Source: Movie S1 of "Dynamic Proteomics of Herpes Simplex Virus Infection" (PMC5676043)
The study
The authors use a library of H1299 human lung carcinoma clones, each with a different host protein tagged with YFP at its own chromosomal location, infect them with herpes simplex virus 1 (HSV-1) and follow single cells by live imaging.

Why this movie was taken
It shows the clone carrying tagged SUMO2, a ubiquitin homolog that can be covalently attached to other proteins, and is one of 400 clones screened. Yellow is SUMO2-YFP. Cyan is a CFP variant (mTurq2) expressed from the viral genome under a CMV promoter, used as a marker of viral gene expression. Grey is the transmitted-light image. The mCherry used for tracking is not evident in the displayed colours. Single panel, no printed clock or scale bar. In the screen, virus (multiplicity of infection 0.5) was adsorbed for 30 min and washed out, then cells were imaged every 20 min for 12 h; this file has 60 frames, so its exact interval and duration are uncertain.

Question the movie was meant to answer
How do the amount and location of SUMO2-YFP behave over time in individual cells exposed to HSV-1, with and without the viral marker?

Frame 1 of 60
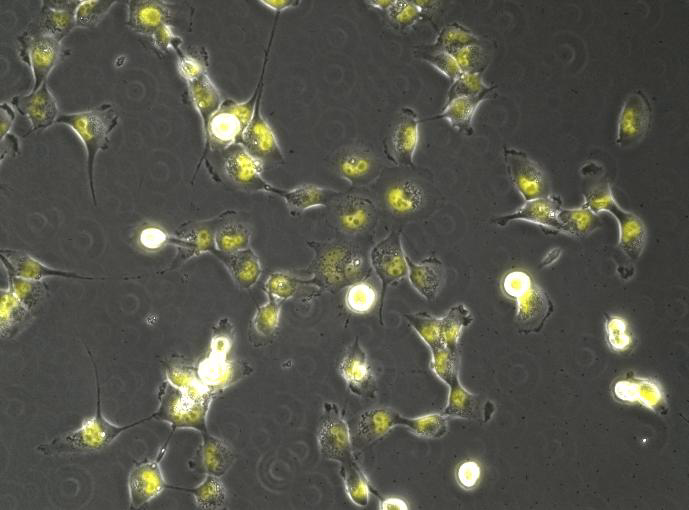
These H1299 lung carcinoma cells carry YFP inserted in their own SUMO2 gene, so the signal reports SUMO2 at roughly native expression, pooling free protein with conjugates. In human cells generally, an E1–E2 (UBC9)–E3 cascade attaches SUMO2 to lysines, mostly on nuclear proteins, and SENP proteases remove it, so the pool turns over constantly and expands under stress. SUMOylation also helps PML bodies gather on incoming herpesvirus genomes and silence them. HSV-1 counters with ICP0, a ubiquitin ligase that, in other work, drives loss of PML and many SUMO2 conjugates (PMC3174244) while free SUMO2 falls only slightly (PMC4836348). At a multiplicity of 0.5, many cells should receive no infecting virus, so the experiment can compare cells that do and do not switch on the viral mTurq2 marker.

At the start, SUMO2-YFP is concentrated in the nuclei of most spread cells, with fainter cytoplasm. Many nuclei look patchy because rounded phase-dark spots, probably nucleoli, interrupt the signal; the movie cannot say whether SUMO2 itself is enriched or excluded there. Cells already differ in brightness. No cell shows mTurq2, so viral expression is undetectable, though genomes may already have entered. Most cells are attached, many with long processes; the few intensely bright rounded ones may be mitotic or dying, and their thickness and phase halo exaggerate their SUMO2 signal.

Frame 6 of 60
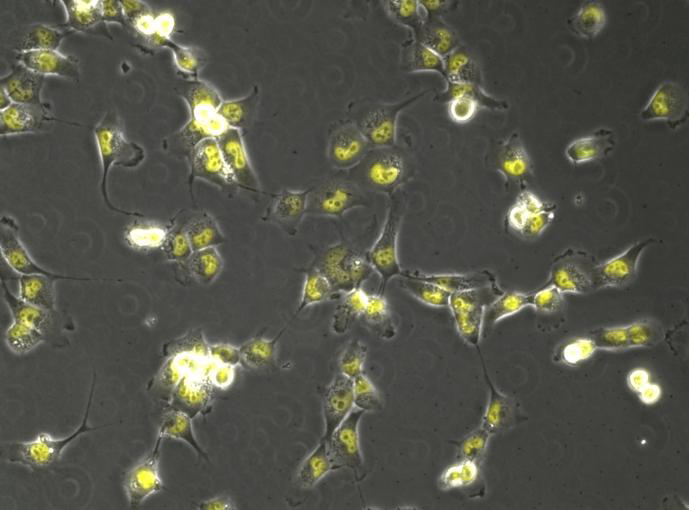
Several of the rounded cells were in mitosis. At least five, including the one beside the central group, resolve into paired daughters over the interval, and three of these pairs have already begun to flatten, so for these cells the earlier "mitotic or dying" resolves to division. The flattened daughters again concentrate SUMO2-YFP in their nuclei, as expected once nuclear envelopes re-form and import resumes. Their fall in brightness mostly reflects loss of thickness and phase halo, so it need not mean SUMO2 was degraded. Other cells have since rounded up.

One small cell near the right-hand group now has a greenish tint, consistent with mTurq2 appearing alongside SUMO2-YFP and so probably the first viral gene expression. It had already drawn in its processes, and its nuclear SUMO2 looks weaker, but one frame cannot show whether infection caused either change. Most other spread cells keep nuclear SUMO2, show no marker and still migrate, so they are uninfected or not yet detectably expressing virus.

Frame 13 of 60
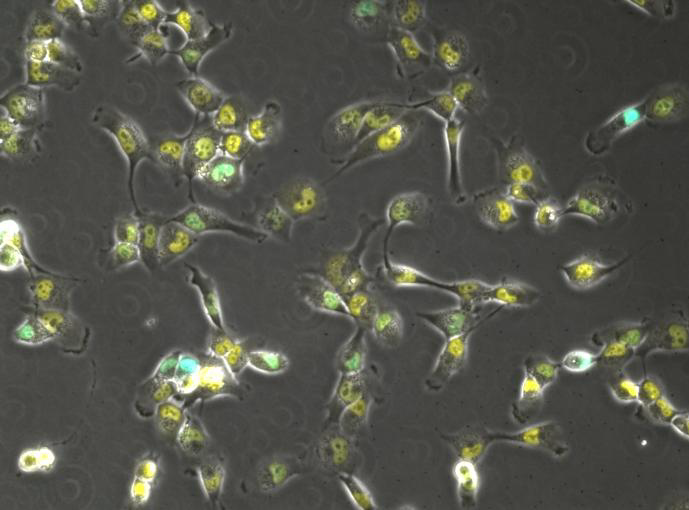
HSV-1 gene expression is now starting cell by cell. More than a dozen nuclei have gained mTurq2 at different times, probably because virus arrival, genome delivery and escape from silencing vary. Marked cells sit beside unmarked ones, as expected at a multiplicity of 0.5. This early wave probably comes from the inoculum, though timing alone cannot exclude spread.

The first marked cell now has a compact, intensely mTurq2-positive nucleus whose SUMO2-YFP has fallen to a little over half its frame-7 level. It has re-elongated, so its earlier retraction was not a lasting infection effect. One cell below the central chain went from clear nuclear SUMO2 to marker-dominated signal. The long-necked cell above lost about a quarter of its nuclear SUMO2 brightness as it stretched, before any clear marker, so shape change could explain that dip. YFP and mTurq2 add to the overlay separately, so the first cell's decline is not just masking and would fit ICP0-driven loss of conjugates. Moderately marked nuclei as a group still hold nearly as much SUMO2 as unmarked ones, so SUMO2 is not abruptly cleared.

Unmarked cells largely keep nuclear SUMO2, and some have rounded and divided.

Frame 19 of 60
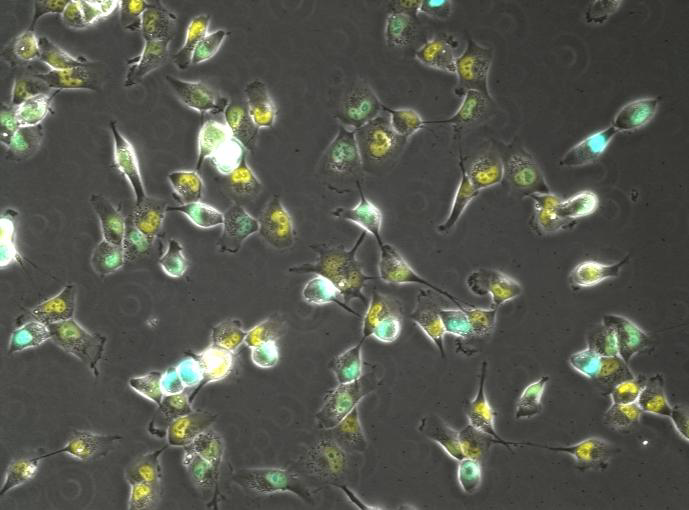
Viral gene expression is spreading through the population, and marked cells are beginning to show cytopathic rounding. Nearly half of the nuclei now carry at least weak mTurq2. Several marked cells, including those in the central chain and beside the lower cluster, pull in their edges and stay rounded without producing daughters, unlike the earlier mitoses. Infection probably disrupts their cytoskeleton and adhesion. Rounding is not uniform: the first marked cell remains attached and elongated.

In the trio above the centre, two nuclei shift from SUMO2-dominated to marker-dominated signal, but their YFP falls by only about a fifth to a third, and that of their unmarked, still brighter neighbour falls by about a quarter. The change in these two is therefore mostly rising mTurq2, and infection-linked SUMO2 loss is not yet shown in them. The long-necked cell has shortened and gained clear marker while its nuclear SUMO2 stays near its frame-13 level, so marker onset there precedes any large loss. The first marked cell, furthest along, has lost most of its nuclear SUMO2, which would fit gradual ICP0-driven loss.

The first marked cell's neighbour has also gained mTurq2; late-expressing inoculum or cell-to-cell spread could explain it. The bright lower-left pair has flattened and separated, consistent with completed division.

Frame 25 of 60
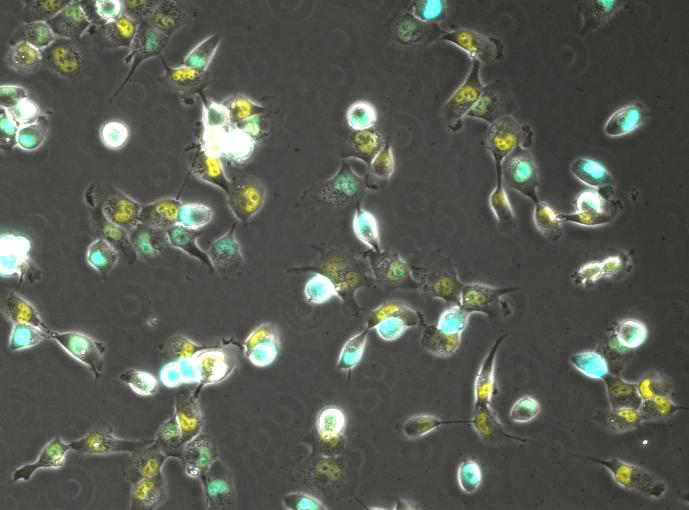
The infected cells are moving further into viral gene expression while many of them round up. Nuclei already carrying mTurq2 mostly brighten, including one in the right-hand group that shifts from mixed signal to strongly marker-dominated, while its unmarked neighbour keeps nuclear SUMO2. The same split now appears across the culture: nuclei without clear marker hold SUMO2-YFP near its starting level, whereas strongly marked, unsaturated nuclei average about two-thirds of it. YFP and mTurq2 add separately to the overlay, so rising marker alone would not lower YFP; infection-linked SUMO2 loss fits better.

Several cells with weak to moderate marker now round up: one of the trio above the centre, one in the lower central chain, and the spindle-shaped cell at upper left, which pulls in its long process over several frames. None has divided. Rounding therefore does not require the highest marker level, and some brightly marked cells remain elongated.

A cell at the right rounds, splits within about three frames and begins to respread. Weak mTurq2 rises in it as it rounds, and its SUMO2-YFP has already dropped by about a third, so a cell in early viral expression can still complete division.

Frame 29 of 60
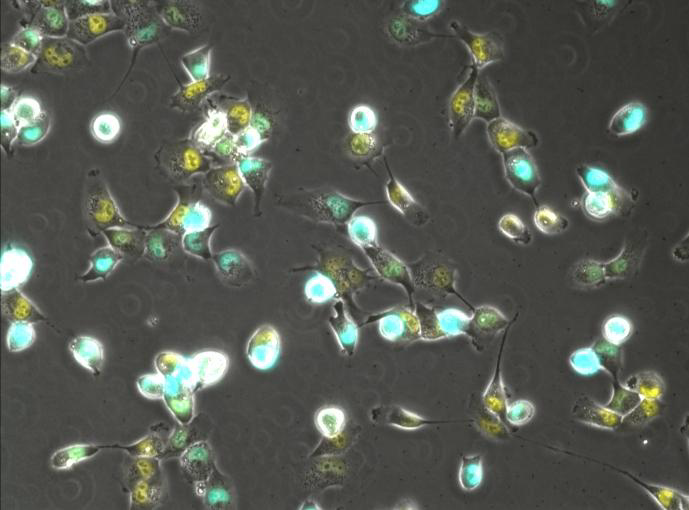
Viral expression and cell retraction are still advancing, but the two are only loosely coupled. In the upper-right chain, one attached cell strengthens its mTurq2 while its SUMO2-YFP falls by about half, and the cell above it keeps nuclear SUMO2. Two cells at the chain's lower end draw in and round up while still SUMO2-dominated. They may be entering mitosis, or responding to infection before the marker is detectable; neither has divided.

The fastest change is at the lower-left cluster. A SUMO2-rich cell with no detectable marker, pressed against strongly marked cells, becomes strongly mTurq2-positive within a single frame as its YFP drops and it rounds. Marker in other cells takes many frames to build up, so fusion with an infected neighbour, which would mix the two cytoplasms, is a better guess than ordinary expression; overlap within the clump is not excluded.

Retraction is partly reversible. Beside the left-hand group, a compact, strongly marked cell extends processes again, and a marked cell above the centre stays spread. At lower left, one marked cell becomes compact after losing its long process, while another gathers its cell body but keeps a tether. The divided pair at the right has flattened, and both nuclei carry weak mTurq2.

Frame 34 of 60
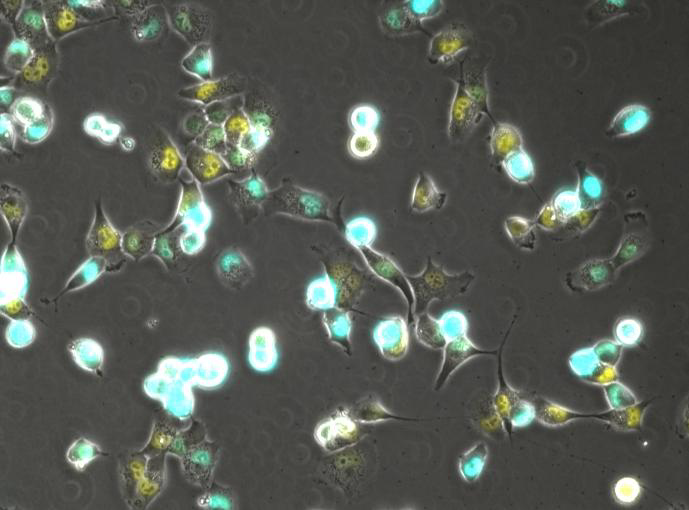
Strong viral expression is now being followed by rounding in cells that can be tracked. In the upper-right chain, the nucleus that recently shifted to strong mTurq2 sits in a cell that stays elongated, then shortens and rounds near the end of the interval. The lower-left cluster, including the cell that abruptly gained marker, becomes almost wholly rounded and marker-bright, with little SUMO2 signal left in that cell. In other HSV-1 infections, viral remodelling of actin and adhesions causes such rounding.

Rounding without marker is less informative. The two SUMO2-dominated cells at the chain's lower end respread without dividing, and so does the spindle cell above the centre, all keeping nuclear SUMO2. Mitosis or lasting cytopathic rounding now looks unlikely for them; transient retraction during migration is more plausible.

The divided pair at the right stays spread while its marker rises unequally, about twofold in one daughter and by about half in the other, and both keep their nuclear SUMO2 steady. Uneven sharing of viral genomes at division is one possible reason. The isolated rounded, marked cell at upper left becomes lobed and sheds a small body, possibly dying, though abnormal division is not excluded.

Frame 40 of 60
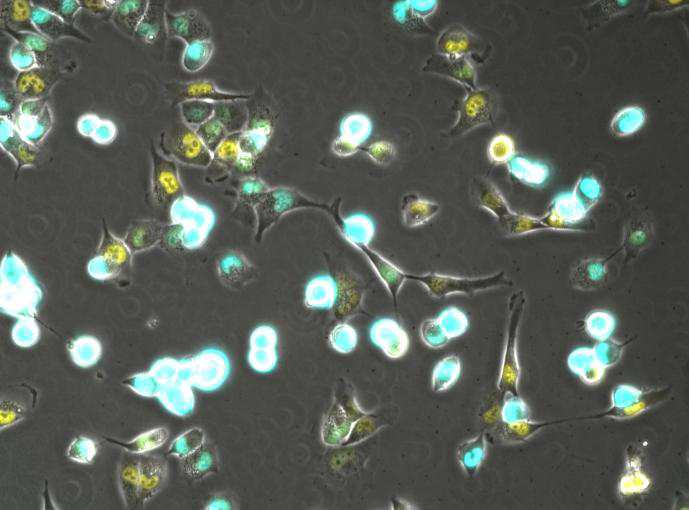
Marked cells keep rounding as viral expression rises. The clearest case lies between the lower central chain and a SUMO2-rich cell with a long process at lower right. Moderately mTurq2-positive and spread at first, it draws in its processes over about three frames, its last thin link to the neighbour gives way, and it ends as a compact, brighter spindle. Rounding concentrates the signal, so not all of that brightening need be new expression. A marked cell in the left-hand chain also rounds, while its neighbour keeps nuclear SUMO2.

SUMO2-rich cells remain dynamic. The rounded cell touching a strongly marked one above the centre divides; it carried a trace of mTurq2 beforehand, and at least one respreading daughter is faintly positive. A bright rounded cell at lower right, with no clear marker, also splits. The cell with the long process there broadens it into a protrusion while keeping full nuclear SUMO2 and no detectable marker. Retention in such cells suggests that SUMO2 loss is not a culture-wide response.

The lobed upper-left cell is now two similar, marker-bright rounded bodies, making division more plausible than I suggested, though neither has flattened.

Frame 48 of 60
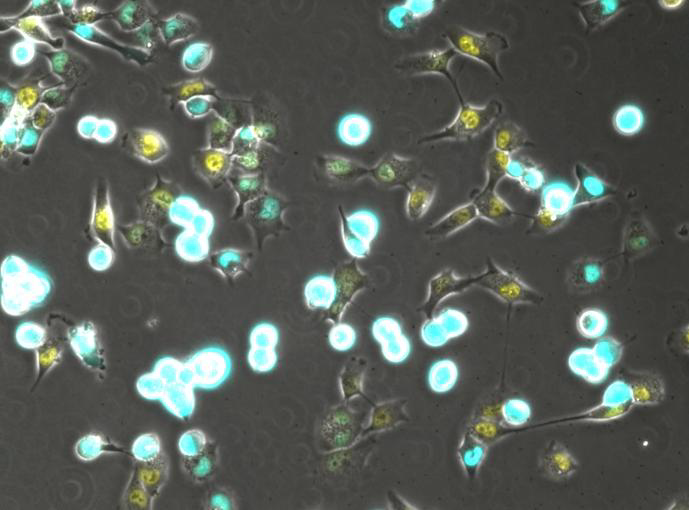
Marked cells now mostly end as rounded bodies that stay where they rounded, so they have retracted without clearly detaching, while low-marker cells keep cycling and migrating. In the left-hand group, a moderately mTurq2-positive spread cell shrinks into the neighbouring rounded clump over about six frames as its marker brightens. Its elongated SUMO2-dominated neighbour changes little, but the nucleus above becomes dimmer as its cell spreads. Flattening or early SUMO2 loss could explain that.

Two bright SUMO2 cells resolve as mitoses. The one beside the marked right-hand group splits and both daughters respread, and the lower-right pair flattens and separates, all with nuclear SUMO2 and little marker. Near that lower-right group, the SUMO2-rich cell that had extended a protrusion moves its nucleus forward along it, leaving a thin tether, so migration persists.

A long-rounded, marker-bright cell at lower left abruptly becomes ragged and dimmer. Late membrane failure or partial reattachment is possible. The paired upper-left bodies still have not flattened, so successful division there remains unproven.

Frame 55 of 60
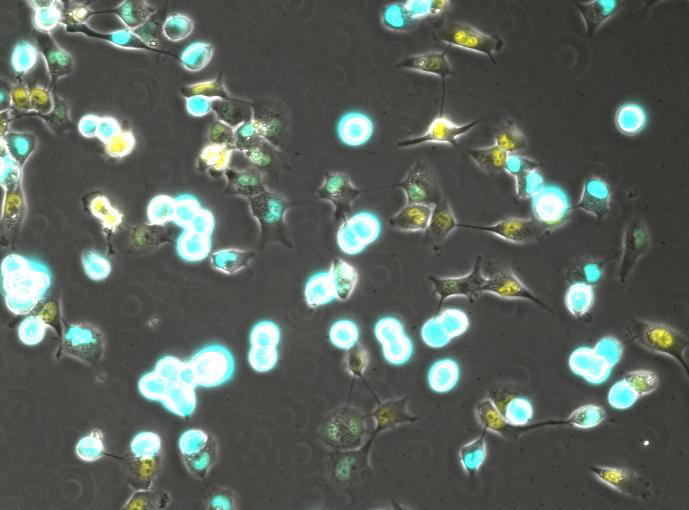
The culture is splitting further into two fates: SUMO2-rich cells complete mitosis, while newly marked cells retract. Three SUMO2-rich cells with little marker, in the upper-left group, the left-hand chain and the open space between groups, round up and split into bright pairs within a few frames. The upper-left pair has already flattened, with SUMO2-YFP back in both nuclei.

Near the third division, a cell touching the rounded clump goes the other way. Its nucleus shifts from SUMO2-dominated to mixed signal over about three frames, then the cell rounds without dividing as marker rises. Its YFP keeps falling through the interval, so SUMO2 loss is real rather than only masked. Onset of viral expression with ICP0-driven loss would fit; fusion with the adjoining infected cells, diluting YFP as mTurq2 enters, is an alternative. A cell on the long process at lower right makes a similar shift as it compacts.

The ragged lower-left cell rounds briefly, then spreads into a flat, strongly mTurq2-positive cell. Reattachment therefore fits better than membrane failure, and shows that infected rounding can be reversible even after a long time. The upper-left paired bodies still have not flattened.

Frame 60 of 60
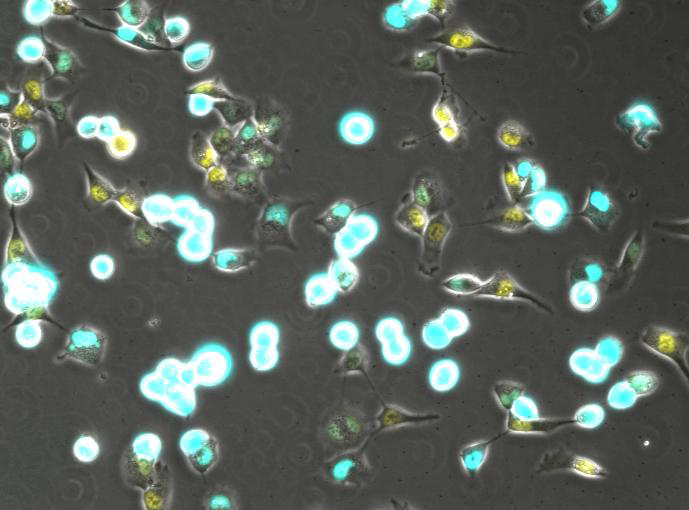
The recording ends with host division and viral expression still advancing side by side. The SUMO2-rich cell in the upper-right chain rounds, splits by the third frame and has begun respreading; the two recently divided pairs in the left half flatten and regain nuclear SUMO2. The SUMO2-rich cell touching the paired upper-left bodies stays round without dividing, so mitotic delay or death is possible.

Below the centre, a flat cell's marker roughly triples without rounding, so expression can rise before adhesion fails. Its already low SUMO2-YFP changes little at first. The cell on the lower-right process does round as its marker brightens. An isolated, long-rounded marked cell at upper right turns bent and ragged but keeps mTurq2; reattachment or late collapse could explain it.

Overall, low-marker nuclei still hold SUMO2-YFP at or slightly above its starting level, through division as well, while the unsaturated strongly marked nuclei hold roughly half or less. The loss is therefore linked to infection and not to bleaching or masking. ICP0-driven conjugate loss would fit, but ICP0 is not shown, and general shutoff of host protein synthesis or cell fusion could contribute.

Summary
These H1299 cells carry SUMO2-YFP mainly in nuclei, where SUMO2 is conjugated to many proteins. At frame 1 most spread nuclei show it, broken up by phase-dark spots that are probably nucleoli, and no cell shows the viral mTurq2 marker. A first marked cell appears by about frame 6 and more than a dozen by frame 13, asynchronously and beside unmarked neighbours. Nearly half of nuclei are marked by frame 19 and roughly 60% by frame 29, more than the 39% expected to receive virus at a multiplicity of 0.5, so secondary spread, transfer between cells or a higher effective dose must contribute. From frames 19 to 29 cells begin to retract; by frame 48 many marked cells are rounded bodies that stay in place to frame 60. Low-marker cells keep nuclear SUMO2, migrate and divide to the end. In other work, incoming genomes meet SUMO-dependent PML silencing, and viral ICP0 removes PML and many SUMO2 conjugates (PMC3174244). At the screen's 20-min interval, 60 frames would span nearly 20 h, not 12 h, so I give frame numbers only.

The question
The movie largely answers it. Without marker, nuclear SUMO2-YFP stays near its starting level throughout, spreads through rounded mitotic cells, and returns to daughter nuclei. With marker, it declines gradually. Aligned to marker onset in 37 tracked nuclei, YFP is already slightly down at onset, falls to about three-quarters six frames later and to just over half by ten to fourteen frames. The first marked cell and the upper-right chain cell lose most of it. YFP and mTurq2 add separately to the overlay, so in unsaturated nuclei this is not masking, and in the SLTM movie YFP falls by only about a tenth after onset. The signal remains mostly nuclear while it fades. Rounded, saturated cells cannot be measured, few tracks reach late times, and free and conjugated SUMO2 look alike. Since free SUMO2 is reported to fall little in infection (PMC4836348), conjugate loss by ICP0 is a likely but unshown cause.

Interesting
1. Rounding is only loosely coupled to marker level and sometimes reverses: a lower-left cell, long rounded, is ragged at frame 48 and flat and strongly marked at frame 60. Infected cells may retain adhesion machinery. Confidence is moderate, since tracking in clumps is difficult. Test with actin and focal-adhesion reporters plus a viability dye.

2. Cells with weak marker can divide. The right-hand cell gains mTurq2 as it rounds and splits (frames 19–25); afterwards one daughter's marker rises about fourfold by frame 40 and the other's by about half. A commentary on this study reports that some infected cells enter mitosis and that most then express little virus, perhaps through silencing or unequal genome inheritance (PMC5750403). The division and unequal marker are fairly certain, the cause is not. Test with labelled viral genomes and lineage tracking.

3. A SUMO2-rich, unmarked cell touching the lower-left infected cluster turns strongly mTurq2-positive within one frame (28–29), whereas other cells take many frames. Virus-driven cell fusion would explain it and would dilute YFP too; overlap in the clump is the main alternative. Confidence is low to moderate. Test with membrane dyes and a fusion-defective virus.

